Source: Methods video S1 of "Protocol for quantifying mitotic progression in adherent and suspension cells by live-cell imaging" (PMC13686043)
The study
A protocol for following mitosis in hTERT-immortalized human BJ fibroblasts, either attached to fibronectin or held on poly-L-lysine as anchorage-deprived "suspension" cells, using a live-cell DNA dye to monitor the state of the chromatin.

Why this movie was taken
It is the fibronectin-adherent condition. Cells were synchronized by double thymidine block, released for 5 h, trypsinized, replated on fibronectin for 1 h and labelled for 1 h with SPY-DNA, which stays in the medium. Left: phase contrast. Middle: SPY-DNA fluorescence (green, DNA). Right: surface plot of the SPY-DNA channel, where height represents fluorescence intensity; the display range is set to remove background. Single optical planes, 20x objective, one frame every 15 min; the printed clock runs from 51 (read as seconds) to 24:01:08 (h:min:s). Scale bar 50 µm.

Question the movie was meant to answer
In adherent cells, when and where do SPY-DNA signal and surface plot change over time, and how do any changes relate to cell shape in phase contrast?

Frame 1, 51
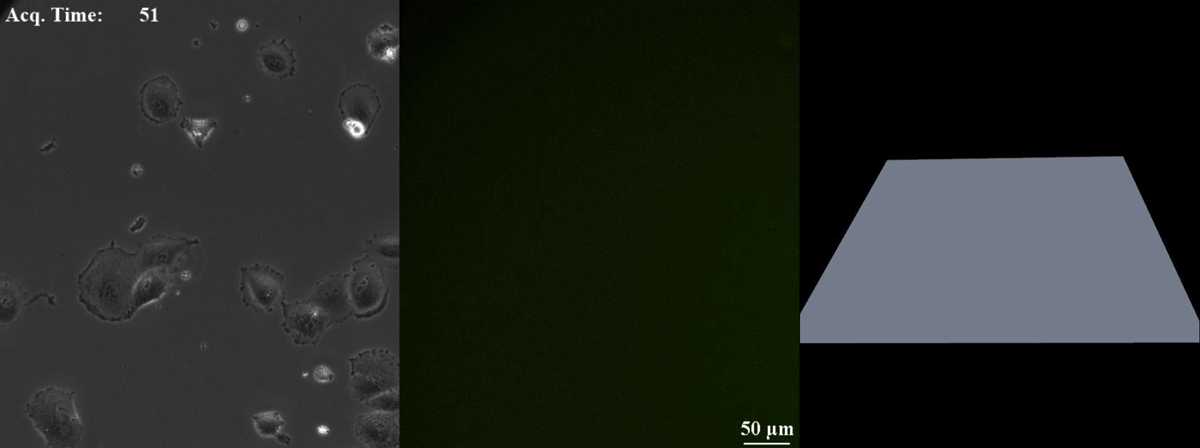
These are human BJ fibroblasts that have just re-attached after trypsinization. Their integrins, mainly α5β1 in fibroblasts, bind fibronectin and drive actin-based spreading. Most cells are already flattened into rounded or polygonal discs with ragged, ruffled margins, and few have the long spindle shape of settled fibroblasts, so they are probably still spreading and have yet to polarize.

Thymidine holds cells near the G1/S boundary. At a little over 7 h after release, many should be in late S or G2, approaching mitosis. In other adherent cells, mitotic entry remodels adhesions and stiffens the cortex so the cell rounds up, while chromosomes condense, then segregate before the daughters respread. SPY-DNA fluoresces when bound to DNA, so compaction should concentrate its signal and raise a peak in the surface plot. The experiment asks when that happens relative to rounding.

For now the system reads as interphase: several flat cells show an intact-looking nucleus with dark nucleoli, which normally disassemble in mitosis. SPY-DNA shows no distinct nuclei and the plot is flat, so dye uptake is probably still too low for any chromatin to stand out. The few small, refractile round bodies cannot be classified by their missing DNA signal, because plainly nucleated flat cells are equally dark; they may be poorly attached or not yet spread cells, fragments or mitoses.

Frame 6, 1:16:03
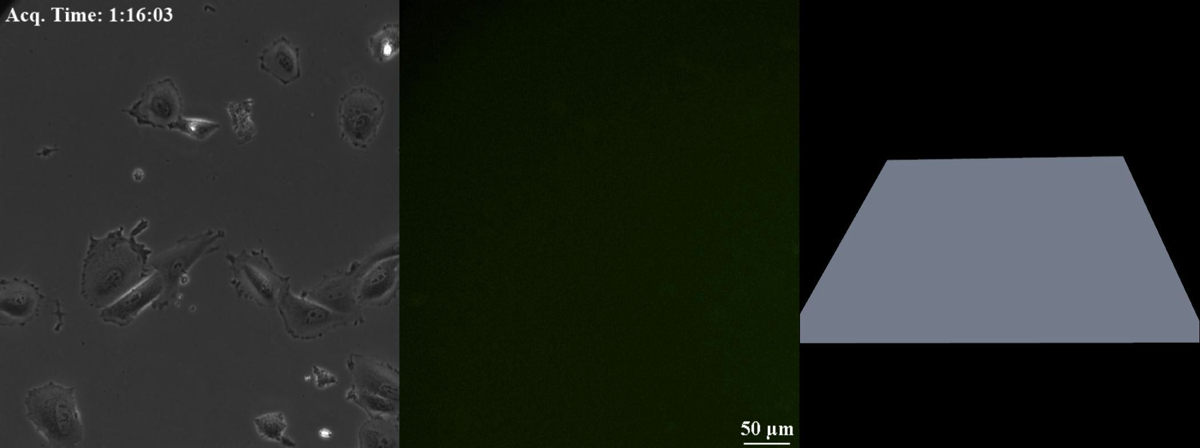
The fibroblasts are moving from spreading to polarizing, and none visibly enters mitosis. In the cluster right of centre, a ragged disc narrows around a lens-shaped cell body by about 30 min and then extends ruffled, uneven margins; its lower neighbour flattens and stretches sideways. In the left cluster, one cell lengthens a process with a ruffling tip, while the cell beneath draws into a spindle. Underneath, Rac/Arp2/3-driven actin assembly probably pushes these margins out, while myosin II pulls on fibronectin-bound adhesions to set a long axis.

The bright sphere on the upper-right cell persists to 31 min, dims and sinks toward that cell's edge by 46 min, and is reduced to a small bright rim by 1:01. At roughly 20 µm it is the size of a whole rounded fibroblast, so it was probably a second cell spreading against its neighbour, although a fragment that detached or was taken up is not excluded.

SPY-DNA stays diffuse and the plot flat, even over nuclei that are obvious in phase contrast, so the dye still says nothing about chromatin state.

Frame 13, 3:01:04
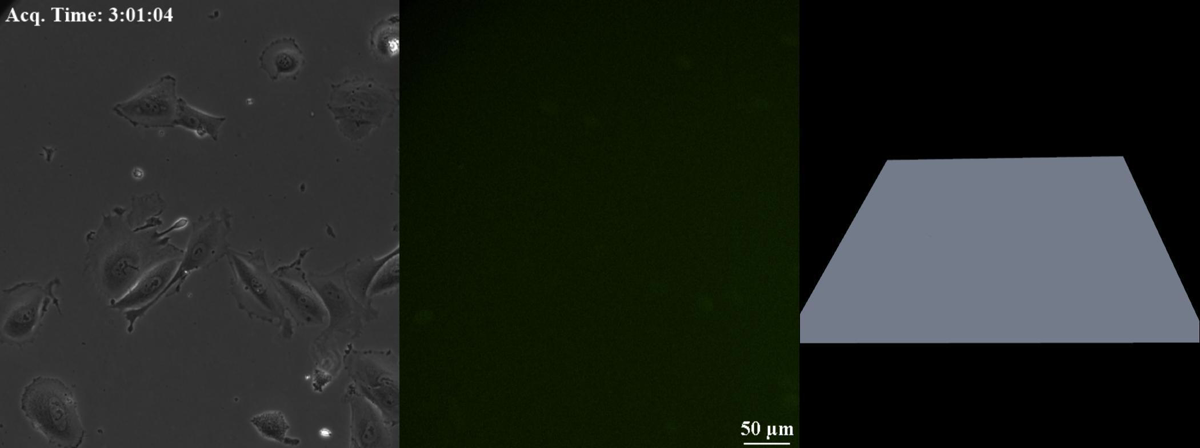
The fibroblasts keep polarizing, and their nuclei are beginning to take up detectable SPY-DNA. Very faint patches now coincide with the nuclei of several flat cells, including the upper-left pair, the top cell and one in the right cluster. The surface plot stays flat, so this signal is below its threshold. The nuclei lie in attached, unrounded cells, so slow dye entry and binding to interphase chromatin is likelier than condensation. That supports the earlier suspicion of incomplete uptake.

In the right cluster, two ragged cells narrow into roughly parallel spindles by about 2:31, while the small refractile cell of the upper-left pair flattens and sharpens its corners. Local adhesion and actomyosin tension probably replace all-round spreading. The upper-right body instead broadens into a thin, banded sheet; by 2:31 it looks like two cells lying edge to edge, though only one nucleus takes up visible dye, which fits the idea that its former sphere was a second cell settling. The top cell's centre thickens from about 2:30, but its flat rim remains anchored, so this is not convincing mitotic rounding.

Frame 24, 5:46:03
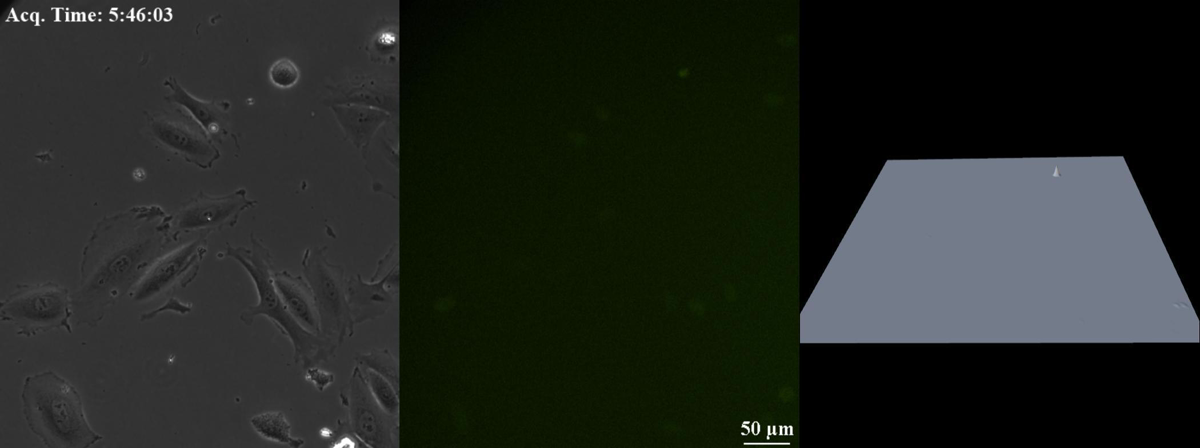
The topmost fibroblast has entered mitosis, the first convincing entry in this movie. It kept changing outline while anchored, with visible nucleoli through 5:31. By 5:46 it is a smooth, refractile near-sphere, its flat margin withdrawn and its nucleoli no longer distinguishable. A compact SPY-DNA spot in the same cell raises the first distinct surface peak. Between those two frames its DNA area shrinks by nearly a third and its peak brightness more than doubles, while the summed signal rises only about a fifth, so packing of chromatin rather than a rush of dye makes most of the peak. Rounding and compaction appear together within 15 minutes; their order is unresolved. Underneath, CDK1 probably drives both, through condensin-dependent chromosome packing and through adhesion loss with RhoA/myosin II cortical tension. The spot is too small to stage.

Other nuclei stay faint in flat cells, so dye uptake alone does not explain the peak. Tiny ripples at the plot's right edge match no rounded cell and probably reflect signal near threshold.

The upper-left pair slides together, showing continued motility. In the upper right, a bright straight boundary forms by 3:46 between two abutting cells, confirming that the sheet was a pair; neither rounded first, so this is not a division.

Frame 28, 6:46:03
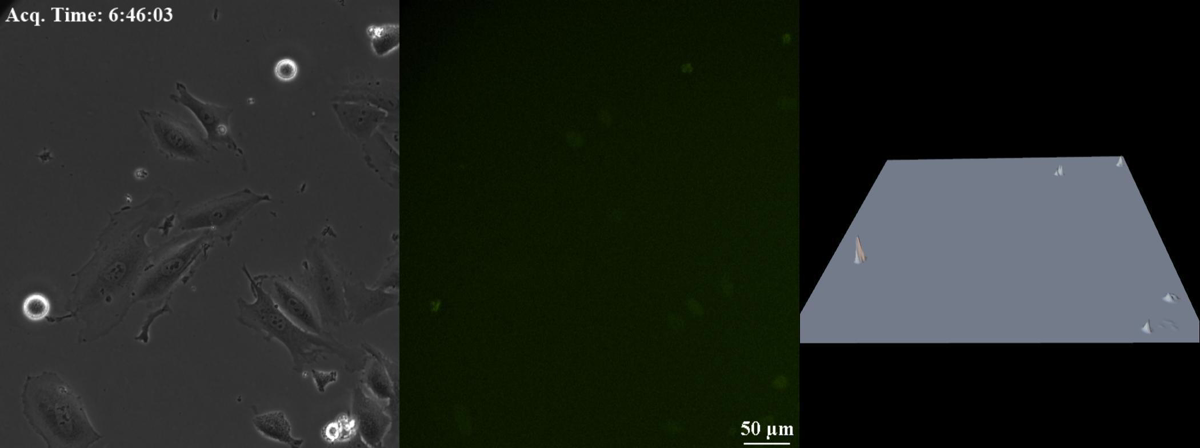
Two more fibroblasts enter mitosis, so division is starting cell by cell rather than all at once. The left-edge cell is flat with a visible nucleus at 6:01, but by 6:16 it is a refractile ball, which becomes smaller and more circular by 6:31. A dark thread still joins it to where its ragged margin lay, probably a retraction fibre on fibronectin. Its DNA area halves and its SPY-DNA peak triples within that one frame while the summed signal hardly changes, as expected if CDK1 activates chromosome packing and cortical contraction together. The upper-right corner cell follows at 6:46: its skirt is drawn in and its nucleus collapses to a compact bright spot, beside a refractile body it has carried since the start.

The topmost cell stays round for the whole hour with its DNA signal still concentrated. It has not visibly divided, so it may be awaiting spindle-checkpoint release or delayed; the DNA is too small to stage.

Several weak peaks emerge on the right. One belongs to the corner cell; another matches a nucleus in a flat lower-right cell, probably from gradual dye loading; others lie near refractile bodies and remain ambiguous. Plot height alone therefore does not identify mitosis. Neighbouring flat cells keep intact nucleoli and continue remodelling their margins.

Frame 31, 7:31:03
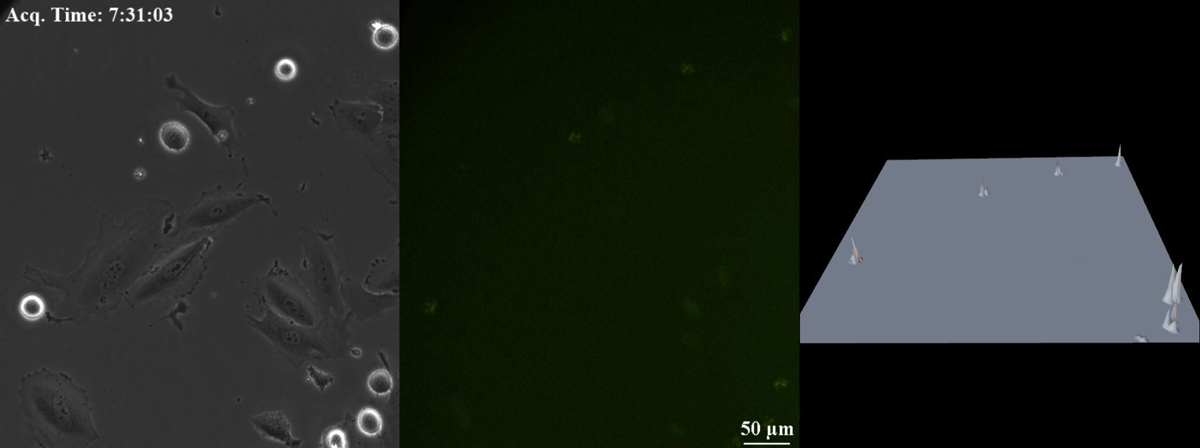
Mitotic entry is now clustering, as expected of a partly synchronized population reaching the G2/M transition. The left member of the upper-left pair shows the most gradual rounding so far: flat with nucleoli at 6:46, a smooth oval without distinct nucleoli by 7:01, then a near-sphere by 7:31. Its SPY-DNA peak starts at 7:01, before rounding finishes, so chromatin compacts while cortical tension is still pulling in the margin. Two lower-right cells also round up, and the upper-right corner cell completes its sphere.

The lower-right nucleus I attributed to dye loading lies in one of these rounding cells, so its weak signal was probably early condensation preceding visible rounding. Its peak and neighbouring ones rise sharply, though crowding prevents assigning each.

The topmost and left-edge cells remain round and undivided after about 1 h 45 min and 1 h 15 min, consistent with an unsatisfied spindle checkpoint, though the cause is unknown. Meanwhile, a flat interphase neighbour pushes a lamella toward the left-edge cell's vacated fibronectin.

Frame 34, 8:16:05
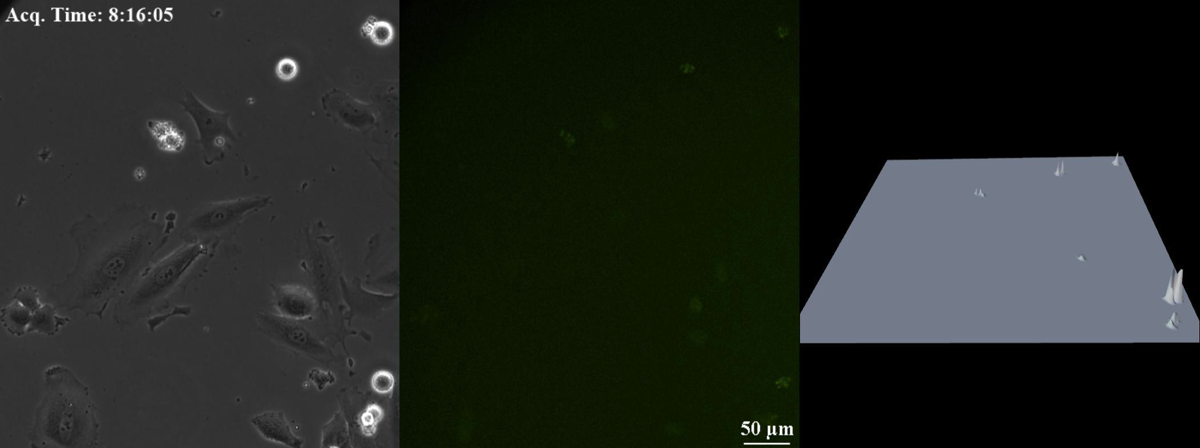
Several fibroblasts are now leaving mitosis, each within one or two frames. The left-edge cell stays a smooth sphere through 7:46, about 90 minutes after rounding, becomes a blebbing cluster by 8:01, and is spreading as three ragged lobes by 8:16. Its chromatin does not part into separate sets: one compact mass persists at 8:01 and becomes a faint, uneven patch lying between the lobes at 8:16, as its surface peak falls and vanishes. Decondensation is therefore visible but clean segregation is not, and three clefts around one DNA patch suggest tripolar or disordered cleavage. APC/C-driven loss of cyclin B probably silences CDK1, permitting cortical relaxation, RhoA-driven furrowing and integrin re-adhesion.

The left member of the upper-left pair follows, blebbing and oblong at 8:16 with its chromatin stretched into two touching clumps and its peak lowered, about 75 minutes after compaction; this could be anaphase. A lower-right cell becomes double-lobed, and the lowest one has reflattened. The topmost cell remains round after 2.5 h, so its delay is individual. In the right cluster, another cell shortens into a smooth oval as a small peak appears over its nucleus, probably early mitotic entry.

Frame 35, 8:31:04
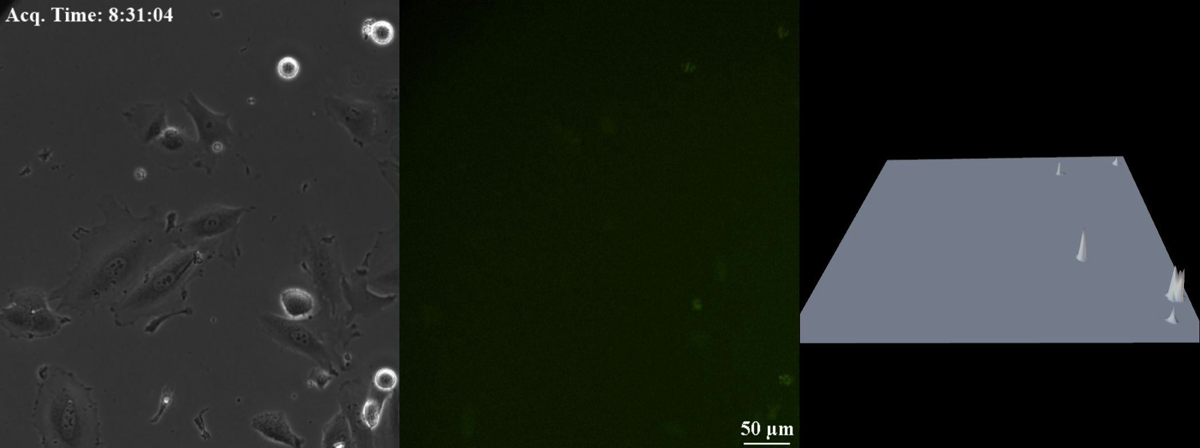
The right-cluster fibroblast has now entered mitosis, confirming the early entry suspected at 8:16. Its flat skirt withdraws and its margin becomes smooth and strongly refractile, while its SPY-DNA peak rises from a nub to a tall spike. Here chromatin signal crossed threshold before rounding was complete, as in the upper-left cell, so compaction and cortical contraction overlap. The cell touching it stays flat with clear nucleoli and no peak, so the switch is cell-autonomous, probably reflecting its own CDK1 activation.

Exit moves quickly in the upper-left cell: within 15 minutes its blebbing lobes become a flattened daughter beside a still-domed one, with ragged lamellae respreading. Its peak vanishes, and most of the faint chromatin that remains lies under the domed daughter, so the DNA may have been shared unevenly. Chromatin is probably decondensing as integrin adhesions re-form. The left-edge progeny have flattened too; the upper lobe blurs into its neighbour and two broad bodies now dominate, while their chromatin remains one irregular patch. A third furrow that regressed would explain this, but a purely cytoplasmic lobe would as well. The topmost cell is still round after 2 h 45 min, with a small DNA peak remaining.

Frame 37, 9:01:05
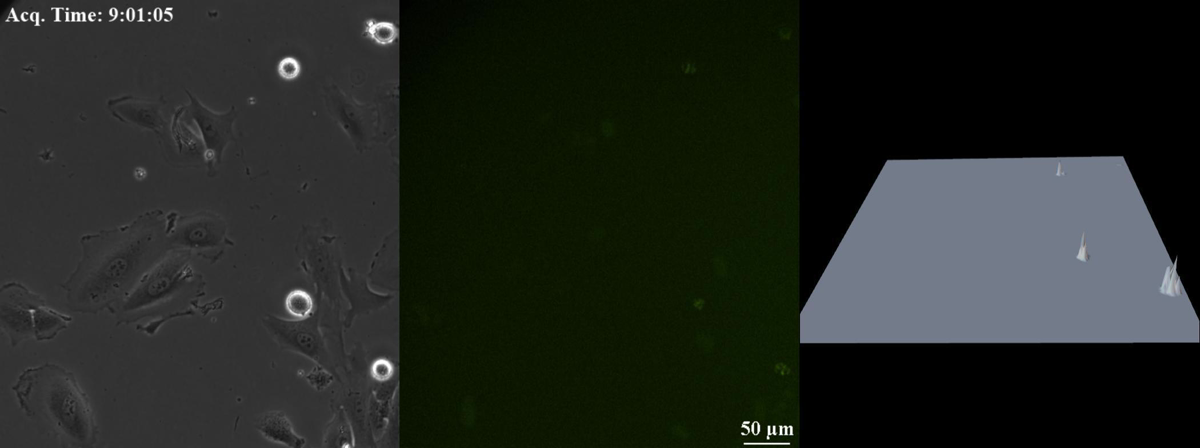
Mitotic fibroblasts at different stages are now diverging. The right-cluster cell finishes rounding, from a squared-off oval to a smaller, brighter sphere, as actomyosin cortical tension probably rises. Its SPY-DNA peak stays tall through 8:46, then becomes shorter and jagged although the cell is still undivided. Chromosomes may be rearranging during congression, or the rising cell may be lifting its DNA out of the single focal plane, so this drop alone is not exit.

Other cells do exit. The lower-right cell beside the remaining sphere flattens by 8:46, as the small separate peak disappears. The taller, multi-pointed peak therefore mostly belongs to that sphere. The upper-right corner cell loses its peak and elongates by 9:01, possibly beginning anaphase a little over 2 h after its chromatin compacted, but no cleavage is visible yet.

The upper-left daughters flatten and move apart, re-forming traction on fibronectin. Each now carries faint chromatin: a small nucleus in the left one, several clumps in the right one, so segregation looks uneven. The left-edge pair stays joined along a bright, narrow boundary. The topmost cell remains round with DNA signal after about 3 h 15 min, still consistent with individual mitotic delay.

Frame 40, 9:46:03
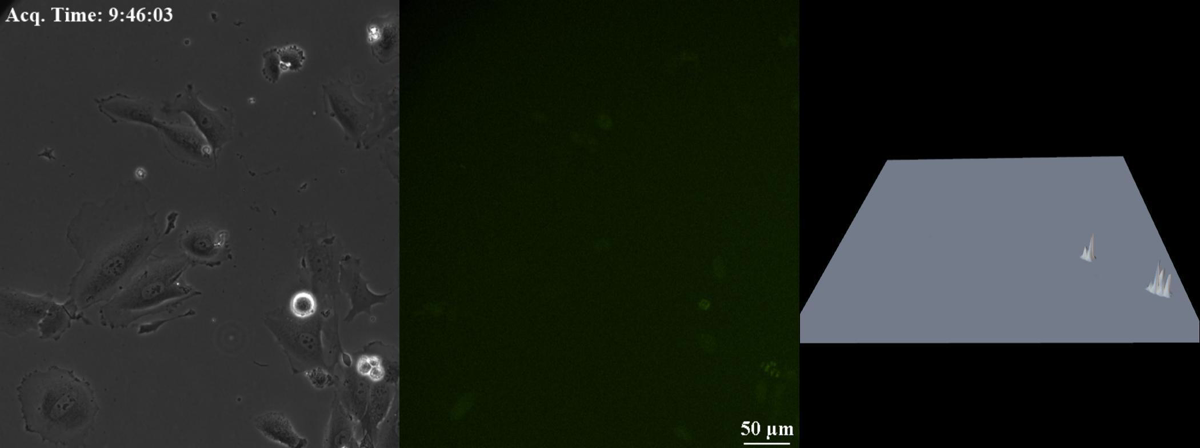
The long-delayed topmost fibroblast finally leaves mitosis, but without showing two daughters. It is still a smooth sphere at 9:16, about 3.5 h after rounding, then a blebbing, two-lobed body at 9:31. By 9:46 it spreads as a ragged horseshoe around a refractile cleft. Its SPY-DNA is a single bar at 9:31 and a single curved, fainter band following the horseshoe at 9:46, as the surface peak shrinks to a dot and vanishes. Two separated chromatin sets never appear, so cleavage may have stalled, or cyclin B may have drained away until the cell slipped past an unsatisfied checkpoint; late but normal anaphase is less likely.

The upper-right corner cell has flattened by 9:16 beside the refractile body it carried from the start, and its chromatin loosens below threshold, supporting my suggestion that its peak loss marked exit. The lower-right sphere becomes lobed between 9:31 and 9:46, nearly 2.5 h after rounding, as its SPY-DNA mass breaks into several clumps and its peak into shorter spikes; some lobes may be blebs.

The right-cluster cell stays round with its jagged peak, confirming that the earlier drop was not exit. The bottom-left cell rounds its outline into a disc but stays flat with nucleoli, so this is loss of polarity, not mitosis.

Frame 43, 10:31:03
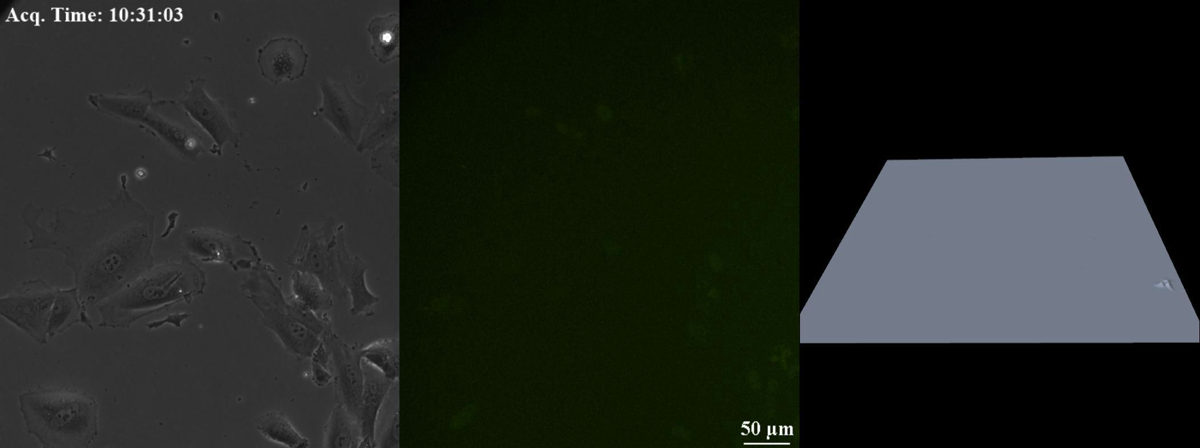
The last clearly mitotic fibroblasts are exiting, and the surface plot nearly empties. The right-cluster cell, round for about 90 minutes, blebs by 10:01 while its SPY-DNA is still one compact mass; by 10:16 the cell domes down and the mass breaks into loose clumps, and at 10:31 a single flat, ragged body holds one brighter clump with fainter pieces around it. Cortical relaxation is therefore visible before chromatin falls below threshold, probably as CDK1 substrates are dephosphorylated. No second daughter or second equal nucleus appears, so chromosomes probably failed to segregate cleanly and the fragments are re-forming separate nuclear lobes.

The lower-right lobes reduce to two, then a refractile sphere beside a flattened skirt, then a spread cell. Its chromatin briefly sharpens at 10:16 under the last refractile sphere, then spreads into several clumps.

The topmost horseshoe closes into one round, flat disc, and its curved chromatin band folds into a lobed ring within it, which favours failed cleavage or slippage over division.

Meanwhile, the cell left of the right cluster extends a lamella that reaches its neighbours, and the bottom-left disc regains corners, so interphase motility continues.

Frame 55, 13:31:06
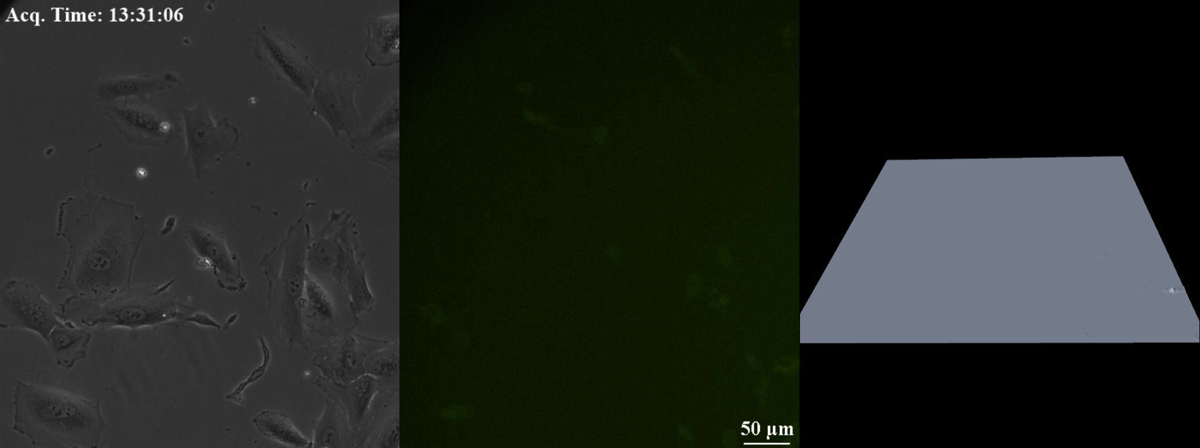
The fibroblasts are back in interphase: over three hours no cell rounds into mitosis, and the population migrates and re-polarizes instead. SPY-DNA returns to faint nuclei below threshold. Cells that did not divide have smooth, oval nuclei, whereas those that passed through mitosis carry lobed or broken-up ones: several clumps in the right-cluster cell, a long, uneven, granular nucleus in the topmost cell and a curved, lobed one at the far lower right. That last, dye-bright nucleus lies where the plot keeps its only tiny spike. In RPE-1 and BJ cells, such deformed nuclei follow mitotic slippage but not cytokinesis failure (PMC13672370), so exit without proper segregation is likely here.

The topmost disc narrows by 11:31 into a single spindle that lengthens and meets its neighbour by 12:01, still one cell.

In the right cluster, the flat cell withdraws its bridge to its left neighbour by 11:01, then lengthens beside the post-mitotic cell, which tapers into a spindle with a raised centre. Rac-driven protrusion and myosin-driven rear retraction probably power this, with contact guiding alignment. The cell that lost the bridge contracts by 12:01 and then respreads. The upper-right corner cell drifts out of view with its refractile body.

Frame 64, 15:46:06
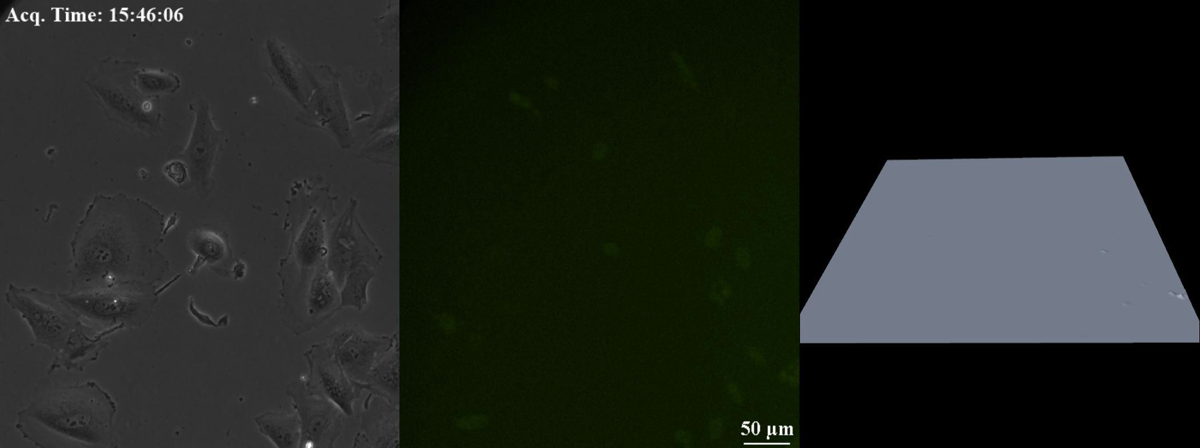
The fibroblasts remain in interphase, and the central cell shows that adherent cells can round up without dividing. At 13:31 it is a spindle with a ruffling end. By 14:31 it has contracted into a domed body, it puts out a fan-shaped lamella by 15:31, and at 15:46 it is compact, refractile and tethered by a stalk, probably a retracting tail. Its SPY-DNA stays faint and oval with no peak above it, so rear release and myosin II contraction during migration fit better than mitosis, though early detachment is possible.

The large left cell pushes a narrow process upward from about 14:16, then withdraws it by 15:31 and spreads as a broad disc, a protrusion that probably failed to mature its adhesions. The upper-middle cell instead lengthens into a spindle.

A vesicular round body shifts between flat cells without a DNA peak, probably a loose fragment or dying cell. The low far-right spikes match no rounding cell; they lie over the bright, lobed nucleus of a lower-right cell that left mitosis earlier, so dense or dye-rich interphase chromatin can cross threshold too. Brief spikes elsewhere last only a frame or two.

